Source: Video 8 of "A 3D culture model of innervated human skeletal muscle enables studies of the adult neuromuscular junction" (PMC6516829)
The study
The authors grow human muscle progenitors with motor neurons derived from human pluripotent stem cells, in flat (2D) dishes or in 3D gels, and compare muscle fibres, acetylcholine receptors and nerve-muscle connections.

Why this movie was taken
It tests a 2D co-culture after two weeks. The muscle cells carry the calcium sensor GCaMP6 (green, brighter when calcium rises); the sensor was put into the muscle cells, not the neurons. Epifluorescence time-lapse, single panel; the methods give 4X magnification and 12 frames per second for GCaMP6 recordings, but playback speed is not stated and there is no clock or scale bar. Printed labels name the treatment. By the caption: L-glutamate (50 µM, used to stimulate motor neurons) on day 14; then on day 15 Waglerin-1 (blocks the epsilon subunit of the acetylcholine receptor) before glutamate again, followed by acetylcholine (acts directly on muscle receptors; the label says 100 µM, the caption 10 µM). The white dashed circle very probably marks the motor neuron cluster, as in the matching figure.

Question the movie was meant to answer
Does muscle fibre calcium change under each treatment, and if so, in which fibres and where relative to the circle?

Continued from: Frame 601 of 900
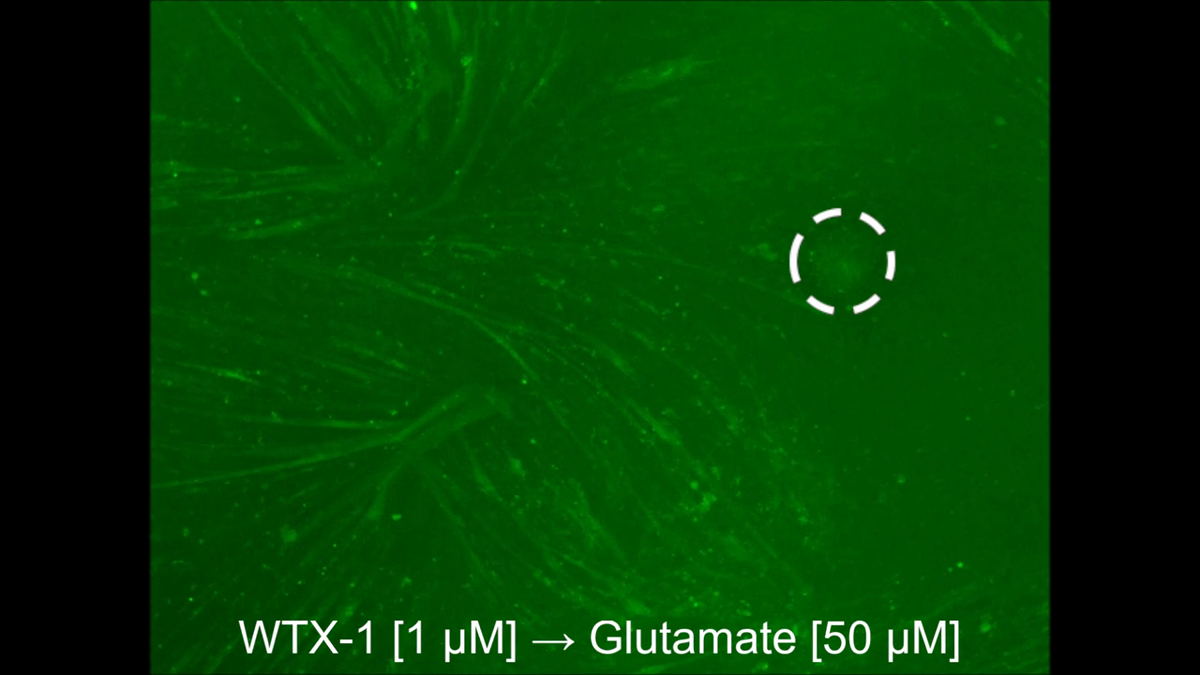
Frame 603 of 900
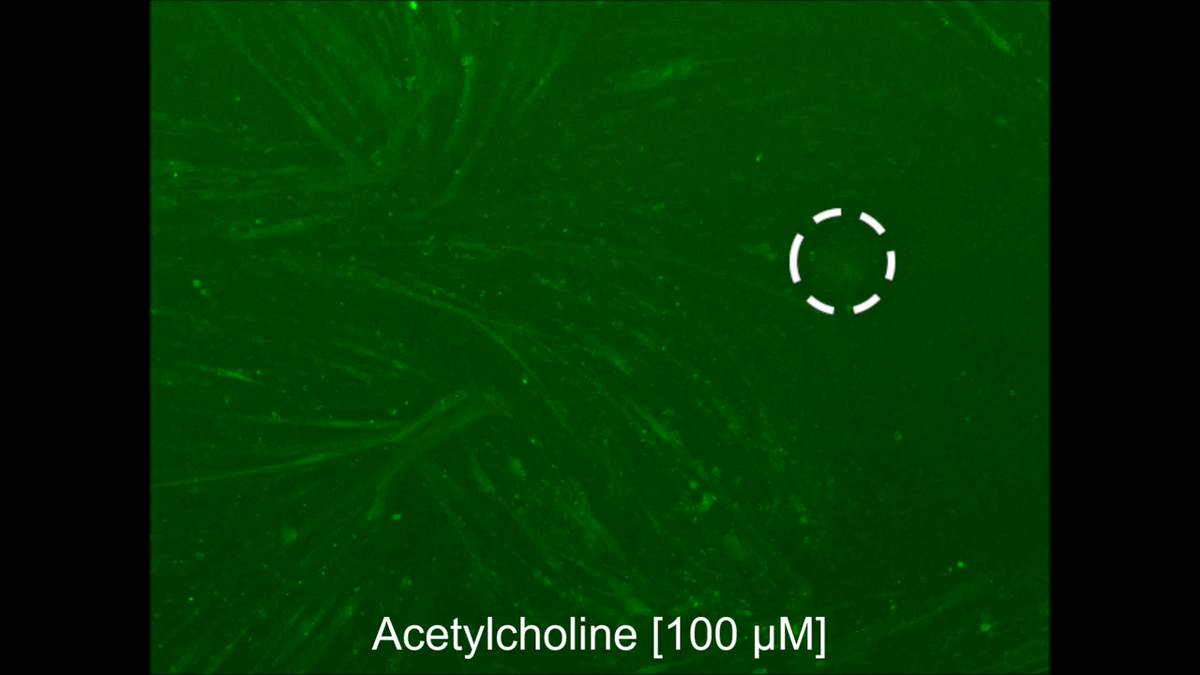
The muscle is still at rest as the acetylcholine recording begins: no myotube in either fan, along the sweeping fibres or near the neuron cluster flares or shortens. The abrupt dimming reaches fibre-free areas and coincides with the new label, so it marks a cut between recordings, not a fall in muscle calcium. The fibres keep almost the same positions while some loose specks are gone, which fits the same day 15 culture after its fluid was disturbed or exchanged.

Acetylcholine bypasses the neurons and opens receptors anywhere on the muscle surface, so excitable fibres should respond whether or not they are innervated, and distance from the circle should matter little. The label does not show that the drug has arrived. Whether Waglerin-1 remains is also unclear; even if it does, gamma-containing receptors should still be available. This is therefore best treated as the starting baseline.

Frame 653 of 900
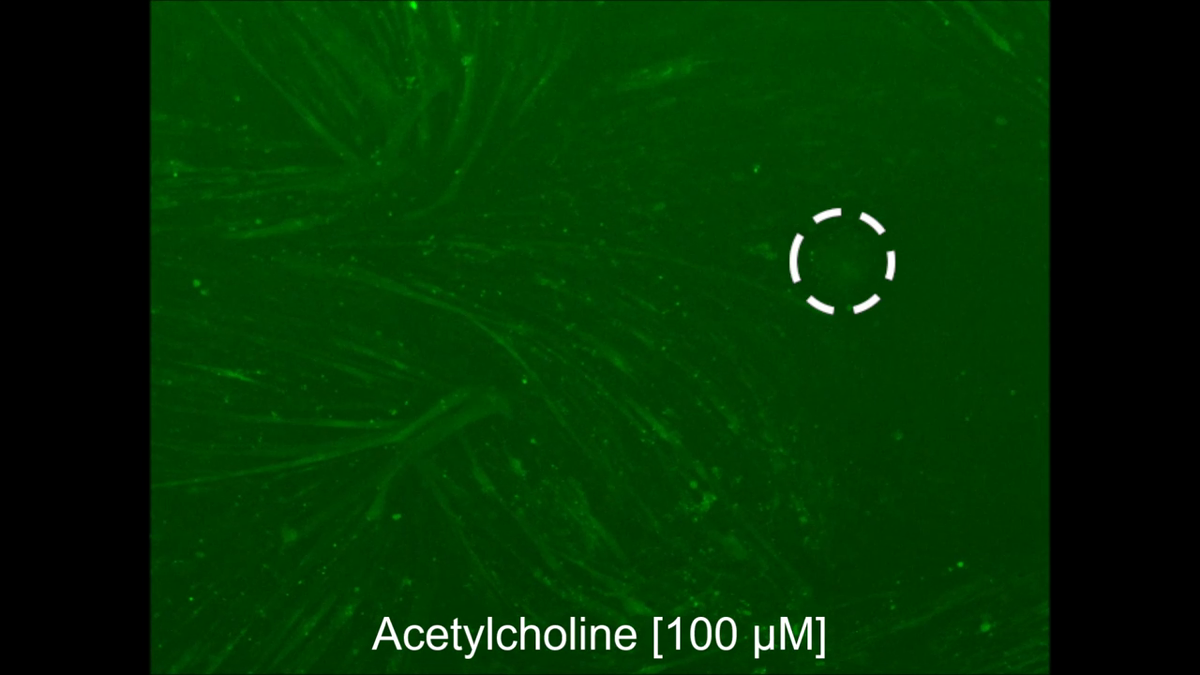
The muscle has not yet answered acetylcholine. No myotube in either fan, along the sweeping fibres or beside the neuron cluster brightens along its length or shortens, and the fibres that flared under Waglerin-1 stay dim too. A few strands become marginally easier to see, but the change is close to the flicker between moments and does not amount to calcium release.

In skeletal muscle generally, receptor opening leads to calcium release within milliseconds, so a cell-side delay is an unlikely reason for this silence. The drug has probably not yet reached the fibres; a loose speck above the circle only creeps along, so there is no sign of strong fluid movement at this point. Receptors that are blocked or desensitised, or poorly excitable muscle, would look the same so far. The stretch gives a steady baseline, against which a later rise across many fibres would stand out clearly.

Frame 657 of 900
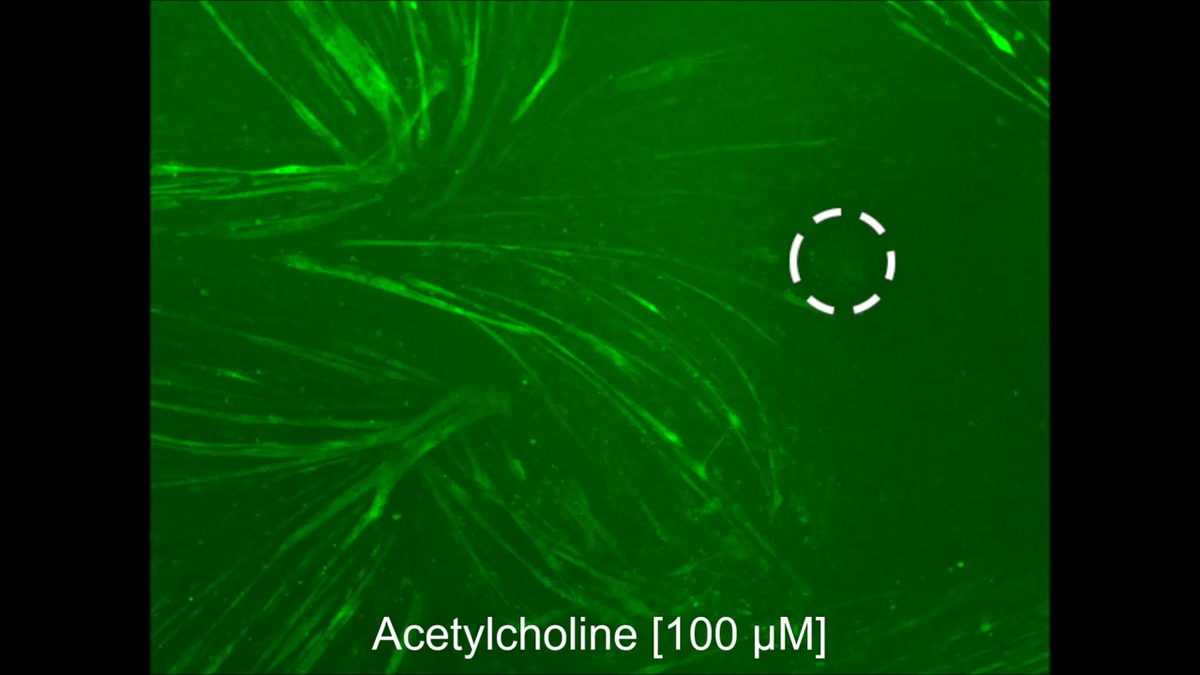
The muscle now answers acetylcholine: many myotubes raise their calcium almost together, within about one frame of the movie. GCaMP6 lights up long stretches of fibre in the upper fan, the far upper-right strands, the sweeping fibres and much of the lower fan, which stayed silent before. The long fibre above the neuron cluster responds again. A diffuse brightening comes just before, probably as fluid is added, but fibre-free areas stay comparatively dim, so the flare is real calcium release. This supports the earlier view that the drug had not yet arrived.

Acetylcholine probably opens receptors on each fibre, and depolarisation then triggers release from the sarcoplasmic reticulum. Response both near and far from the circle fits direct action without nerve input. Many fibres silent under glutamate are therefore excitable, so the earlier silence more likely reflects missing or blocked nerve drive. If Waglerin-1 remains, gamma-containing receptors probably carry much of this response. No clear shortening is visible.

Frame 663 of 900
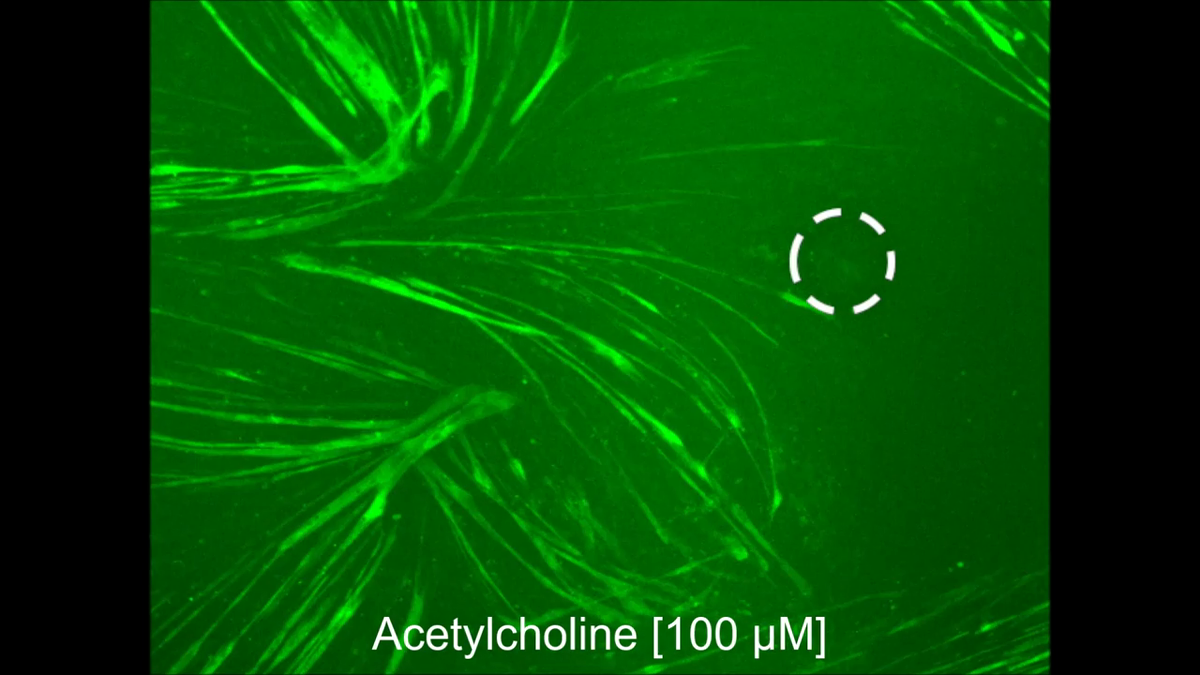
The acetylcholine response is still building and recruiting muscle. Fibres already lit at the last note brighten further, and the lower fan, whose hub was dim, now fills with signal out to its strands. Thin fibres in the far lower-right corner also emerge. At the edge of the neuron cluster, a swelling that was only just visible becomes bright, and a thin strand links it back to the sweeping fibres, so it is the end of a long fibre that reaches the cluster. Most of the rise comes early and then slows, with no decay yet. Background rises too, partly as out-of-focus light from the fibres, but fibres gain much more than the spaces between them.

The continued climb probably combines repeated or prolonged calcium release while acetylcholine stays in the bath with GCaMP6's own slow binding. The far upper-right strands and upper fan lead, while the lower hub and lower-right fibres lag, which could reflect drug spreading across the dish or differing receptor density. The fibre at the circle is therefore excitable too, so its earlier silence is not explained by unresponsive muscle. The fibres hold their positions, so contraction is not evident, perhaps because they are anchored or immature.

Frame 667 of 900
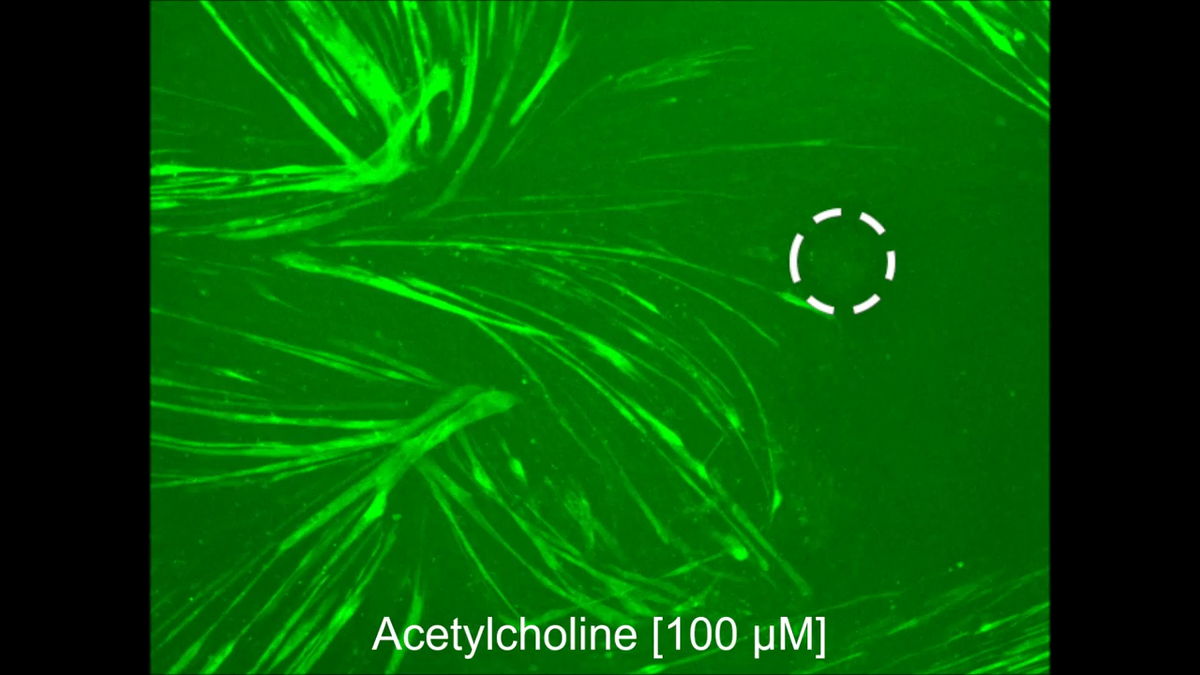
The muscle's acetylcholine response levels off in the fibres that answered first but is still spreading in the later ones. The far upper-right strands and most of the upper fan gain little more. The lower fan's hub, the sweeping fibres and the thin fibres in the far lower-right corner are still climbing clearly, and more faint fibre stretches become visible, so the muscle as a whole has not reached a plateau. Background rises throughout, including the fibre-free area beyond the neuron cluster; out-of-focus fibre light alone does not easily explain a rise so far from muscle, so part of the brightening is optical, but these fibres gain more than their surroundings.

The unequal timing would fit acetylcholine still spreading across the dish, or slower calcium build-up where fibres are thicker or bundled. In the early responders a held signal suggests that calcium release, and perhaps calcium entry, is roughly balancing pumping back into the sarcoplasmic reticulum, although the brightest strands are now at the image's ceiling and could hide a further rise or a decline. No fibre yet shows the fall expected if receptors desensitised strongly, and no clear contraction appears.

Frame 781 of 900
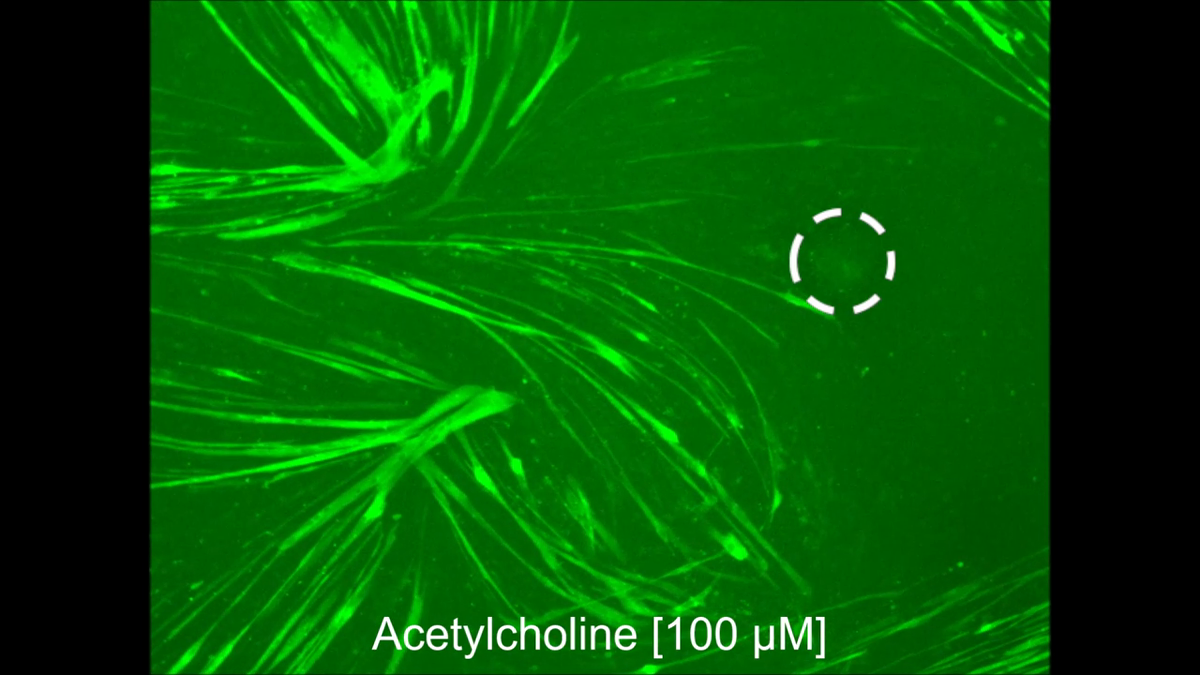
The muscle first completes its acetylcholine response, then holds it instead of returning to rest. The lower fan's hub gains most in the early part, climbing by roughly half again before levelling off. After that both fans, the sweeping fibres, the far upper-right strands and the fibre end at the neuron cluster all stay bright along their length, while a few thin strands in and near the upper fan fade slightly. A shadow and then a glare briefly cross fibre-free areas without any matching change in the fibres, which marks them as optical.

The first responders under Waglerin-1 and glutamate were already fading over a comparable number of frames, so this drive is both broader and longer-lasting. Acetylcholine remaining in the bath probably keeps enough receptors open to sustain calcium release or entry against pumping. Strong receptor desensitisation would be expected to lower calcium, but no broad fall is visible; slow GCaMP6 unbinding, or signal at the image's ceiling in the brightest fibres, could hide a modest one. The swollen end of one sweeping fibre creeps back along its axis while its neighbours stay put, which suggests slow shortening of that fibre.

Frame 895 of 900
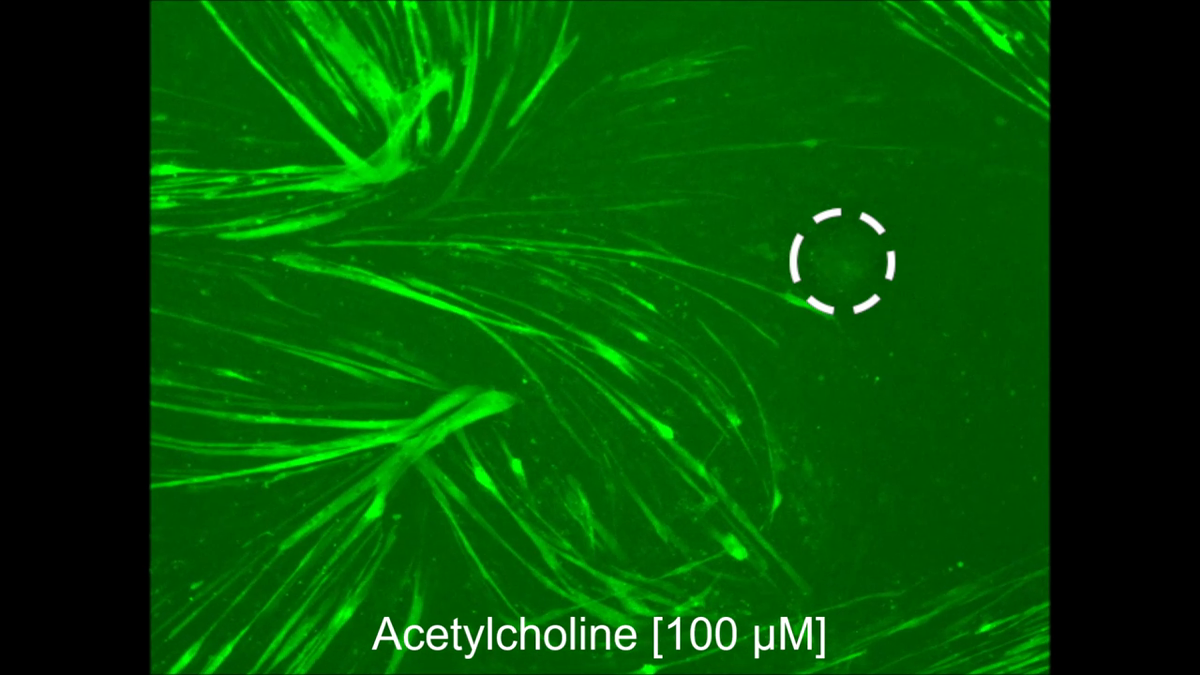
The muscle ends the movie still holding most of its acetylcholine response. Both fans, the main sweeping fibres, the far upper-right strands and the fibre end at the neuron cluster stay bright, losing only about 5% of their raised signal across this interval; thin strands, including those between the upper fan and the cluster, fade a little too. Background falls by a slightly larger share, so little of this need be calcium clearance, though partial receptor desensitisation or pumping overtaking release could contribute. The swelling on one sweeping fibre keeps creeping back along its axis and grows rounder while neighbouring fibres barely move, so this fibre is probably shortening or pulling loose at its far end. In the authors' flat muscle-only culture, acetylcholine likewise made fibres contract and one break. No coordinated contraction is visible here.

Across the movie, then, acetylcholine raises calcium in many fibres regardless of distance from the circle, whereas glutamate under Waglerin-1 was followed by only a few transient responders. The muscle is excitable, but nerve-driven transmission remains unproven. With no glutamate response on day 14, these recordings cannot show what blocking epsilon receptors changes.

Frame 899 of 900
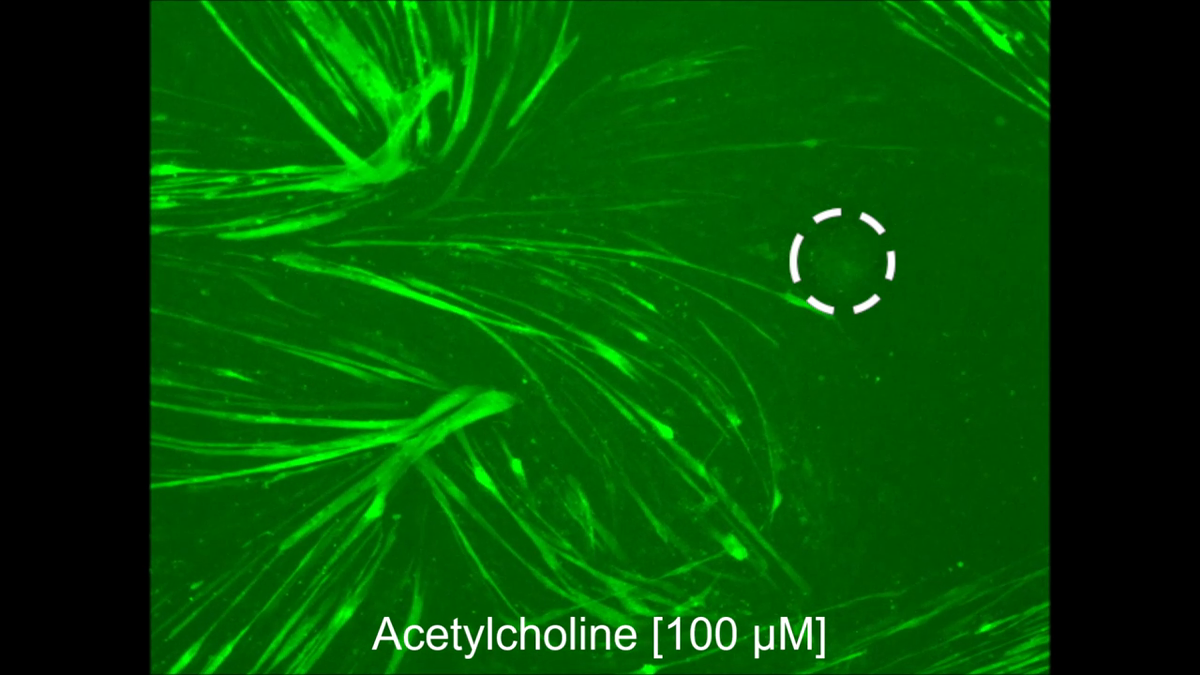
The muscle does not visibly change over these last few frames: both fans, the sweeping fibres and the fibre end at the edge of the neuron cluster keep their raised GCaMP6 signal, and none shortens. The slow fading of thin strands noted before cannot be followed over so short a span.

The recording therefore ends with calcium still high in many fibres, before any recovery. Acetylcholine is probably still in the bath, keeping calcium release or entry close to balance with pumping, but without a washout the movie cannot show whether the fibres would return to rest once the drug is gone. Nor can it tell a true plateau from a sensor or camera near its limit in the brightest strands. The faint, steady glow inside the circle remains uninformative about the neurons, which carry no sensor.

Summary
In this two-week dish, motor neurons should release acetylcholine onto human myotubes, whose receptors depolarise the membrane and trigger calcium release from the sarcoplasmic reticulum. GCaMP6 reports only the muscle side. There is no clock, so times are frame numbers. Each recorded image lasts about 2.5 movie frames, as expected if 12 images per second are shown at 30, so playback may be close to real time, with 30 frames to a second.

On day 14 under glutamate (1–299), no fibre responded, although the fluid was disturbed near 40. The record then cuts to day 15. Under Waglerin-1 and glutamate, muscle was quiet until 345; from 347 a few fibres raised calcium one after another: the far upper-right corner, the edge of the upper fan, a long fibre above the neuron cluster, then a strand into the upper fan's hub (peak near 391). All were at or near rest by 591.

Acetylcholine was labelled from 603, yet fibres stayed quiet through 653, probably until the drug arrived. At 657 many responded, led by the upper fibres; the lower fan followed and its hub climbed until about 700. The response largely persisted to 899. One sweeping fibre probably shortened slowly; no coordinated contraction was visible.

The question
The movie answers this partly. Acetylcholine clearly raises calcium in most visible fibres, both far from the circle and in a fibre ending at its edge (653 versus 657, 663 and 899). Glutamate after Waglerin-1 is followed by a transient rise in only a few fibres, near and far (347–475, nearly gone by 591), together about 7% of the fibre area that later answers acetylcholine. Glutamate alone on day 14 gives no detectable rise in any fibre (1–299).

The muscle is therefore excitable on day 15, but acetylcholine was not tested here on day 14, and nerve-driven transmission is not shown. Without a glutamate response before the toxin, the movie cannot show whether Waglerin-1 blocks anything, or which receptor subunit matters.

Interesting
Sparse, staggered responders appear despite Waglerin-1 (347–475), starting as fluid seems to be added. They could mark fibres innervated through gamma-containing receptors, or spontaneous, disturbance-evoked or direct glutamate responses. In the authors' 3D movies, saline on a co-culture and glutamate on muscle alone each changed far fewer fibres than glutamate on a co-culture, which weakens the last two, but those are not 2D dishes. I am confident of the rises but not their cause. Vehicle additions, tubocurarine (blocks both receptor forms) and muscle-only 2D cultures would separate these.

Upper fibres lead and lower ones lag under both drugs (347–391, 657–667). The drug may have entered from that side, or those fibres may be more excitable. The order is clear, the reason a guess; a tracer dye in the added drug would tell.

Calcium stays high under acetylcholine (667–899). Incomplete receptor desensitisation, prolonged calcium entry or slow clearance could explain it; image saturation could exaggerate it. The persistence is clear, the mechanism uncertain. Washout, acetylcholine pulses, patch recording and a lower-affinity sensor would help.

Few responsive fibres lie around the neuron cluster, and almost none on its side away from the fans, even at 663 and 899. Neurons may have displaced muscle, fibres may have detached, or seeding was uneven; fibres lacking the sensor or receptors would also look absent. The pattern is clear, but this is one field. Staining for myosin, neurofilament and acetylcholine receptors across many clusters, with muscle-only dishes, would test it.

